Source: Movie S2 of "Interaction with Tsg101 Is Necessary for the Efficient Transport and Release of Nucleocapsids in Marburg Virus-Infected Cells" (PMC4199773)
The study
Tsg101 is a component of the cellular ESCRT machinery. The Marburg virus nucleoprotein NP carries a short motif, PSAP, already known to bind Tsg101. The authors use recombinant viruses, knockdown and imaging to ask what this interaction does during infection.

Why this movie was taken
To follow Tsg101 and viral nucleocapsid material together in living cells. Huh-7 human hepatoma cells were infected with a recombinant Marburg virus that also encodes VP30-RFP, then transfected with Venus1-Tsg101 and Venus2-Tsg101. Red: VP30-RFP, a nucleocapsid-associated viral protein; dense accumulations of nucleocapsids in the cytosol are called inclusions. Green: Tsg101-Venus1/2, two halves of a fluorescent protein that fluoresce only when Tsg101 molecules interact with each other. Single panel, both colours overlaid. Filming began 28 h after infection. The caption gives one frame per 30 s for 136.5 min, but the printed clock runs from 0 to about 67.5 min, so the true interval is uncertain. Scale bar 10 µm.

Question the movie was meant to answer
Where is the Tsg101 signal relative to the VP30 signal, and does this change over time?

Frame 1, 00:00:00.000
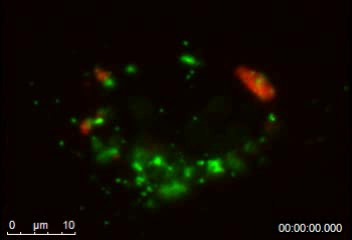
Marburg virus builds its nucleocapsids in the cytosol of this hepatoma cell: NP wraps the viral RNA, VP30 and other proteins join it, and the products accumulate in inclusions. From earlier work, mature nucleocapsids leave inclusions and travel along actin to the plasma membrane, where VP40 drives budding. Tsg101, part of ESCRT-I, normally sorts ubiquitinated cargo on endosomes by recognising P(S/T)AP motifs. NP carries such a motif, so the experiment asks whether Tsg101 meets nucleocapsid material, and where. Venus reports only Tsg101 molecules that have paired, so unpaired Tsg101 is invisible; paired halves usually stay joined, so the signal may outlast the interaction.

At 28 h after infection, VP30 is already concentrated in one large inclusion about 7 µm long and two smaller ones across the cell. Most paired Tsg101 lies elsewhere, in puncta and larger clusters curving around a dark central area, probably the nucleus. These are probably endosomes, some perhaps enlarged or clumped by overexpression. Tsg101 nevertheless abuts both small inclusions, and a faint patch overlies the large one. The two pools are thus mostly separate but touch at a few sites; one overlaid image cannot distinguish recruitment from chance proximity or overlap in depth.

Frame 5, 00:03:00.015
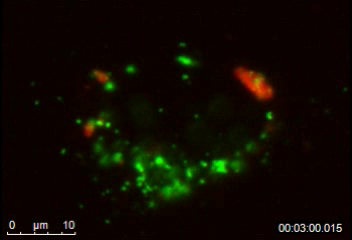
Paired Tsg101 is being rearranged on slowly moving structures, while the viral inclusions keep their form and their Tsg101 contacts. Beside the lower small inclusion, an elongated Tsg101 body resolves into two puncta about 1.2 µm apart; one stays at the inclusion and the other lies farther off. Another elongated Tsg101 cluster nearby separates into two. These could be endosomes dividing, or clumped vesicles sliding apart or tilting in depth.

The contacts persist: a Tsg101 body still abuts the upper small inclusion, and the patch over the large inclusion keeps its place as that inclusion shifts about 0.3 µm. This favours attachment over passing contact, but only weakly, because a neighbouring Tsg101 punctum shifts similarly, as if the local cytoplasm were moving together. Most paired Tsg101 remains outside the inclusions, with no clear new recruitment. No VP30 particle can be followed leaving an inclusion, though fast transport would be missed at about one image per minute.

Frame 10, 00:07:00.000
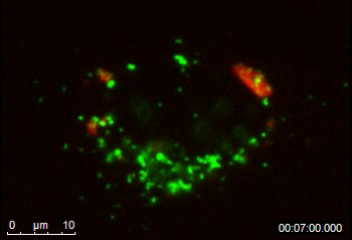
A body carrying paired Tsg101 now moves up to the large inclusion, giving the first visible approach between the two pools. It stays about 2 µm beyond the inclusion's lower end until clock 5 min, then covers roughly 2 µm in two steps, the larger in the last minute, and ends against that tip. A rest followed by a directed run suits an endosome moved by motors, but PSAP-driven capture is only one explanation; chance arrival would look the same, so what matters is whether it stays.

The older contacts persist. Tsg101 still abuts both small inclusions and overlies the large one. Beside the lower small inclusion, a dimmer speck of VP30, already present at the start beneath a bright Tsg101 punctum, becomes easier to see as the Tsg101 around it resolves into several puncta. It may be a fragment of the inclusion or separate nucleocapsid material, and one punctum overlaps it here. Tsg101 clusters across the cell sharpen into puncta together, which suggests a focus change rather than fragmentation. Most paired Tsg101 remains away from VP30.

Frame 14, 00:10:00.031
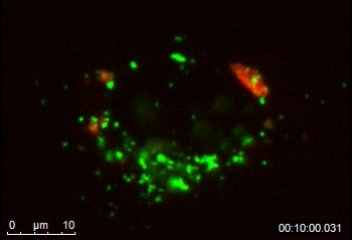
The newly arrived Tsg101 body stays at the lower tip of the large inclusion for all three minutes, which argues against a brief passing encounter. Body and inclusion shift together by about 0.4-0.5 µm, but neighbouring puncta drift the same way, so shared motion does not prove attachment. Tsg101 over this inclusion is more than the single faint patch noted earlier: a brighter spot keeps its place, with smaller specks mainly along the outer edge, perhaps several vesicles or Tsg101 assemblies on or within it.

Contacts look less stable at the lower small inclusion. The VP30 speck persists with Tsg101 beside it, yet one Tsg101 punctum moves off by almost 1 µm before pausing. Far from any visible VP30, another punctum jumps about 1.5 µm in the last minute, so runs like the earlier approach also occur without viral material nearby, probably as ordinary motor transport. Most paired Tsg101 remains outside the inclusions.

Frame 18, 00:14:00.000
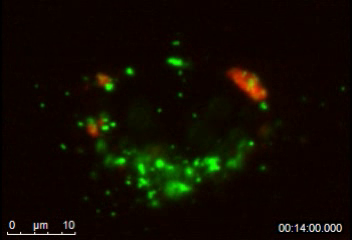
Tsg101 traffic runs in both directions relative to viral material, while the established contacts hold. A punctum that began about 1.6 µm from a faint VP30 patch below the large inclusion travels roughly 2 µm, mostly after clock 11 min, away from the patch and up to the perinuclear Tsg101 clusters. Another, far from VP30, covers about 1.5 µm in the first minute and then barely moves. Such stop-and-go steps suit endosomes on motors, and show no general flow of Tsg101 into inclusions.

The arrived body remains by the tip of the large inclusion, now about seven minutes in all, though it shifts about half a micrometre around it, so it may be loosely tethered or merely confined. The brighter spot on this inclusion keeps its place. At the lower small inclusion, an outlying Tsg101 punctum moves back about 0.5 µm toward the VP30 speck, so its earlier excursion was not a lasting departure. The hazier clusters and dimmer VP30 patch probably reflect focus drift.

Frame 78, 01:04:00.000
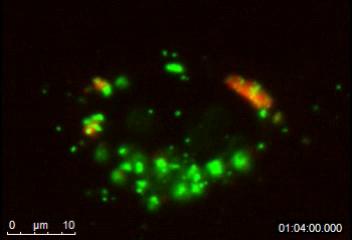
Paired Tsg101 has become more closely associated with viral material over these 50 clock minutes, although its main pool remains in the perinuclear clusters. At the lower small inclusion, where puncta earlier surrounded VP30, Tsg101 forms a compact cap, and overlap with VP30 is evident from about 53 min. Overlap also appears on the upper small inclusion, and a separate Tsg101 body steps about 1 µm closer to it between 58 and 59 min without clearly joining.

A new association builds beyond the lower tip of the large inclusion. The faint VP30 patch that lay there earlier, about 4 µm off, draws in to about 2 µm, and Tsg101 lies along it from about 24 min and coincides with it by 54 min. A punctum touches it near 40 min and leaves again. The body carrying both signals then persists to 64 min; it could be nucleocapsid material bound to Tsg101 or held against an endosome. Tsg101 still occupies the tip and still marks the large inclusion.

PSAP-mediated recruitment could explain this. VP30 bleaching does not, since VP30 in the inclusions has not dimmed. Paired Tsg101 brightens about 1.6-fold across the cell between 8 and 54 min, roughly as much as over the large inclusion, so accumulating Venus pairs could account for that gain; the small inclusions gain more. The final rounding of perinuclear clusters is probably defocus, as they were sharply irregular minutes earlier.

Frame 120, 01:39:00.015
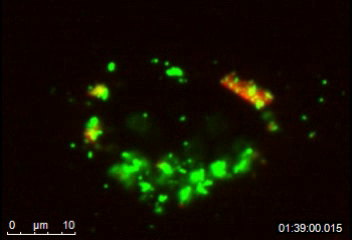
Paired Tsg101 now appears built into the viral inclusions as well as touching them, although its largest pool stays perinuclear. By 84 min many Tsg101 specks stud the large inclusion, which is slowly lengthening, and they are still there at 99 min. Sharper focus than at 64 min accounts for some of this. At its lower tip, the long-resident Tsg101 signal now overlaps VP30. In the upper small inclusion, overlap spreads across most of the VP30 by 99 min.

The small body carrying both signals persists, 1-2 µm farther from the large inclusion, so VP30 and Tsg101 probably travel together, perhaps as nucleocapsids bound to Tsg101 or to an endosome. A VP30 speck also lies at the edge of a perinuclear Tsg101 cluster, with its signal partly overlapping it.

Contact does not ensure capture. The Tsg101 body that approached the upper small inclusion meets its Tsg101 cap at about 65 min and stays against it for roughly ten clock minutes. It then slides past the inclusion and leaves, and by 99 min it is about 4 µm from the cap. The cap itself stays, so some Tsg101 is held there while a whole Tsg101-bearing body, probably an endosome, is not. Lasting contacts fit PSAP binding but do not prove it, and irreversible Venus pairing would also favour accumulation.

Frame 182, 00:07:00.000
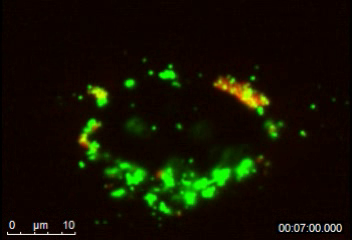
Tsg101 association with viral material has been maintained. Tsg101 specks now overlap VP30 along much of the large inclusion, and overlap still fills most of the VP30 in the upper small one. Overlap on the large inclusion has spread since 99 min, but paired Tsg101 across the cell has brightened by about as much, so this fits Tsg101 retained on nucleocapsids through NP without showing new recruitment.

The clock restarted after 02:15, but the arrangement of structures carries straight across the reset. It then advances half as far per image, while a slow rhythm of focus and drift keeps returning after the same number of images. The first clock therefore probably ran double, and about 75 min of filming is likelier than 142; earlier runs would then have been twice as fast.

The contacts are being remodelled. The lower small inclusion has opened from a compact body into a chain about 5 µm long, with VP30 patches flanked by Tsg101 puncta. A distinct Tsg101 spot sits just beyond the large inclusion's tip, probably the long-resident body, which has moved back off the VP30. The body carrying both signals persists with several puncta around it; its brief blurring was defocus.

Away from visible VP30, a punctum over the probable nucleus moves about 2.4 µm between clock 4 and 6.5 min, so ordinary Tsg101 transport continues. The main pool remains perinuclear, with VP30 specks beside it.

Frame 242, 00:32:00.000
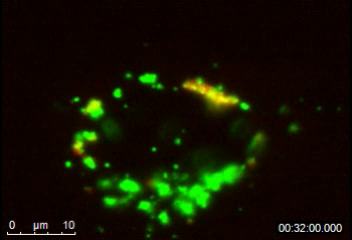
Tsg101 stays with the viral inclusions while the cell's contents rearrange, which supports lasting association. Since the last note, the large inclusion has moved about 4.5 µm and the main perinuclear clusters only 1.5-2 µm, yet a Tsg101 spot, presumably the same one, remains at or just beyond its tip, and Tsg101 overlaps VP30 along its length. A Tsg101 cluster near the same edge of the nucleus moved about 3 µm the same way, so flowing cytoplasm could carry them all. In similarly sharp images at 6.5 and 29 min, Tsg101 over this inclusion rises by about a tenth while VP30 and the cell's total Tsg101 signal hold steady, so the inclusion may now be gaining Tsg101 beyond the general brightening. The smoother overlap at 32 min is probably partly blur.

The upper small inclusion keeps its overlap. The lower chain has loosened: one Tsg101 body now sits about 2.7 µm from the VP30 patch, while others still touch it.

From about clock 27.5 to 31.5 min, what is probably one Tsg101 punctum moves roughly 4 µm out of the perinuclear clusters toward this chain. It stops about 2.5 µm short of the nearest Tsg101 body, so this is ordinary-looking transport without demonstrated capture. The perinuclear pool remains dominant.

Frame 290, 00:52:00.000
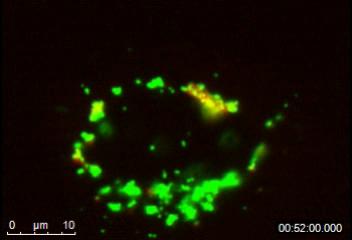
Tsg101 and viral material stay joined and draw closer at several sites. The Tsg101 spot that sat just beyond the large inclusion's tip joins that tip between about 37 and 40 min and is still there at 52 min. The inclusion grows thicker, with a blurred lobe carrying both signals on its nuclear side, so part of it lies at another depth. In the better focus at 52 min, Tsg101 and VP30 form intermingled specks, so some of the smooth overlap at 32 min was blur. Tsg101 over this inclusion has risen a further tenth or so since 29 min, while the cell's total Tsg101 signal has barely changed.

In the lower chain, a thin VP30 strand now reaches the Tsg101 body that had seemed to separate, suggesting continuing linkage. The body carrying both signals now runs continuously into a neighbouring VP30 speck that also overlaps Tsg101, probably by attachment. The upper small inclusion keeps its overlap between two Tsg101 caps.

The VP30 speck beside the dominant perinuclear pool behaves differently: it overlapped the edge of a Tsg101 cluster during the first clock and has since come to lie most of a micrometre from it. It keeps some Tsg101 signal, so the early overlap may have been contact with the cluster or overlap in depth rather than binding. This difference alone therefore cannot show selective binding through NP's PSAP motif. The two puncta over the probable nucleus barely change position.

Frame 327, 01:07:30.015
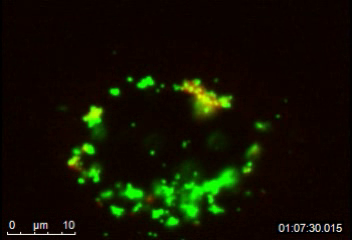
Paired Tsg101 remains on the viral inclusions to the end of filming. If the first clock ran double, as the image rhythm suggests, the whole sequence lasts about 2 h 16 min rather than 3 h 22 min. The large inclusion keeps its intermingled Tsg101 specks and tip-bound Tsg101 as it shifts about 1 µm, and the upper small one keeps its broad overlap. These patterns return after brief defocus around 64 min.

The lower chain is still being remodelled: a Tsg101 body moves about 1.6 µm along it and by 61 min curls partly around VP30, while the Tsg101 body reached by the VP30 strand becomes several lobes, perhaps clustered vesicles separating. The continuous link I read as attachment beside the two-signal body has opened by 60 min, so it was weak or chance contact; both parts still carry both signals.

The main pool stays perinuclear, and its neighbouring VP30 speck carries proportionally less Tsg101 than the inclusions do. VP30 over the large inclusion has dimmed by about a tenth since 52 min, too little and too late to explain the overlap. Over the movie, Tsg101 thus shifts from mostly touching VP30 to overlapping it. General brightening of the reporter accounts for part of this, but even allowing for it, about twice as much of the inclusions' VP30 area coincides with the cell's brightest Tsg101. That is consistent with NP-PSAP recruitment; without a PSAP mutant or unrelated Venus control, this movie cannot prove that mechanism.

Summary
Marburg virus concentrates nucleocapsid material, marked here by VP30, in cytosolic inclusions. From other work, NP's PSAP motif can bind Tsg101, an ESCRT-I protein that normally sorts endosomal cargo. At the first clock's start, paired Tsg101 lay mainly in perinuclear puncta and clusters, probably endosomes, and mostly touched the inclusions at their edges. One Tsg101 body reached the large inclusion's tip at 7 min and was still there at 14 min, while other puncta moved in both directions.

By 64 min Tsg101 overlapped parts of both small inclusions, and a VP30 patch near the large one had acquired Tsg101 and become a small body carrying both signals. Specks studded the large inclusion by 84-99 min. Contact was not always lasting: another Tsg101 body stayed against the upper small inclusion from about 65 to 75 min, then left. After the clock restarted (it had passed 02:15), overlap continued through 32 min and was still present at 67.5 min, as the inclusions became granular or loosened into chains. The perinuclear pool grew brighter and more confluent but stayed dominant. No VP30 particle was seen leaving for the plasma membrane, though sampling was too slow to exclude it. The first clock probably ran double, so the whole sequence probably lasted about 2 h 16 min.

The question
Paired Tsg101 lies mainly outside VP30 material, but a minority sits on or in the inclusions, and that association increases from edge contact (first clock 0 and 10 min) to overlap (64 min, then second clock 32 and 67.5 min). Between 8 min and the end, Tsg101 signal over the large inclusion triples, while the cell's total roughly doubles, an underestimate because the clusters saturate. General brightening, from continued expression or stable Venus pairing (PMC6597557), thus explains much of the gain on the large inclusion, especially under the first clock. The small inclusions gain beyond it early, and the large one mainly under the second clock. VP30 bleaching does not explain the gain, since VP30 in the large inclusion holds steady until a late fall of about a tenth. The movie answers "where, and does it change" fairly clearly in projection, but the cause only partly. Overlap in depth could still exaggerate the increase. Shared motion is weak evidence of binding, because the whole field drifts back and forth in step with focus. Unpaired Tsg101 is invisible, and the movie does not test PSAP dependence.

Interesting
1. A VP30 speck overlaps the edge of a dense perinuclear Tsg101 cluster during the first clock, then comes to lie about 1 µm from it and keeps proportionally less Tsg101 than the inclusions. Nucleocapsid material may differ in how accessible NP's motif is, or the early overlap may have been contact or depth. Confidence is low, since the speck is small and beside a saturated cluster. Test with three-dimensional super-resolution imaging of NP and Tsg101, comparing wild-type and PSAP-mutant viruses.

2. The large inclusion lengthens from about 7 to 9 µm, then thickens and shortens, changes from smooth to granular, and ends about 6 µm closer to the upper small one. Maturing nucleocapsids, Tsg101 binding or whole-cell reshaping could do this. The change is clear, its cause is not. Test with a cell-outline marker, photobleaching recovery of VP30, and infected cells without Venus-Tsg101.

3. The perinuclear Tsg101 puncta become larger, brighter, confluent bodies. Excess or locked Tsg101 pairs may enlarge or clump endosomes, which could itself affect the inclusions. I am fairly sure of the brightening, less sure of the size, because saturation makes neighbours merge, and unsure of its origin. Test in uninfected cells with endosome markers, and with tagged endogenous Tsg101.

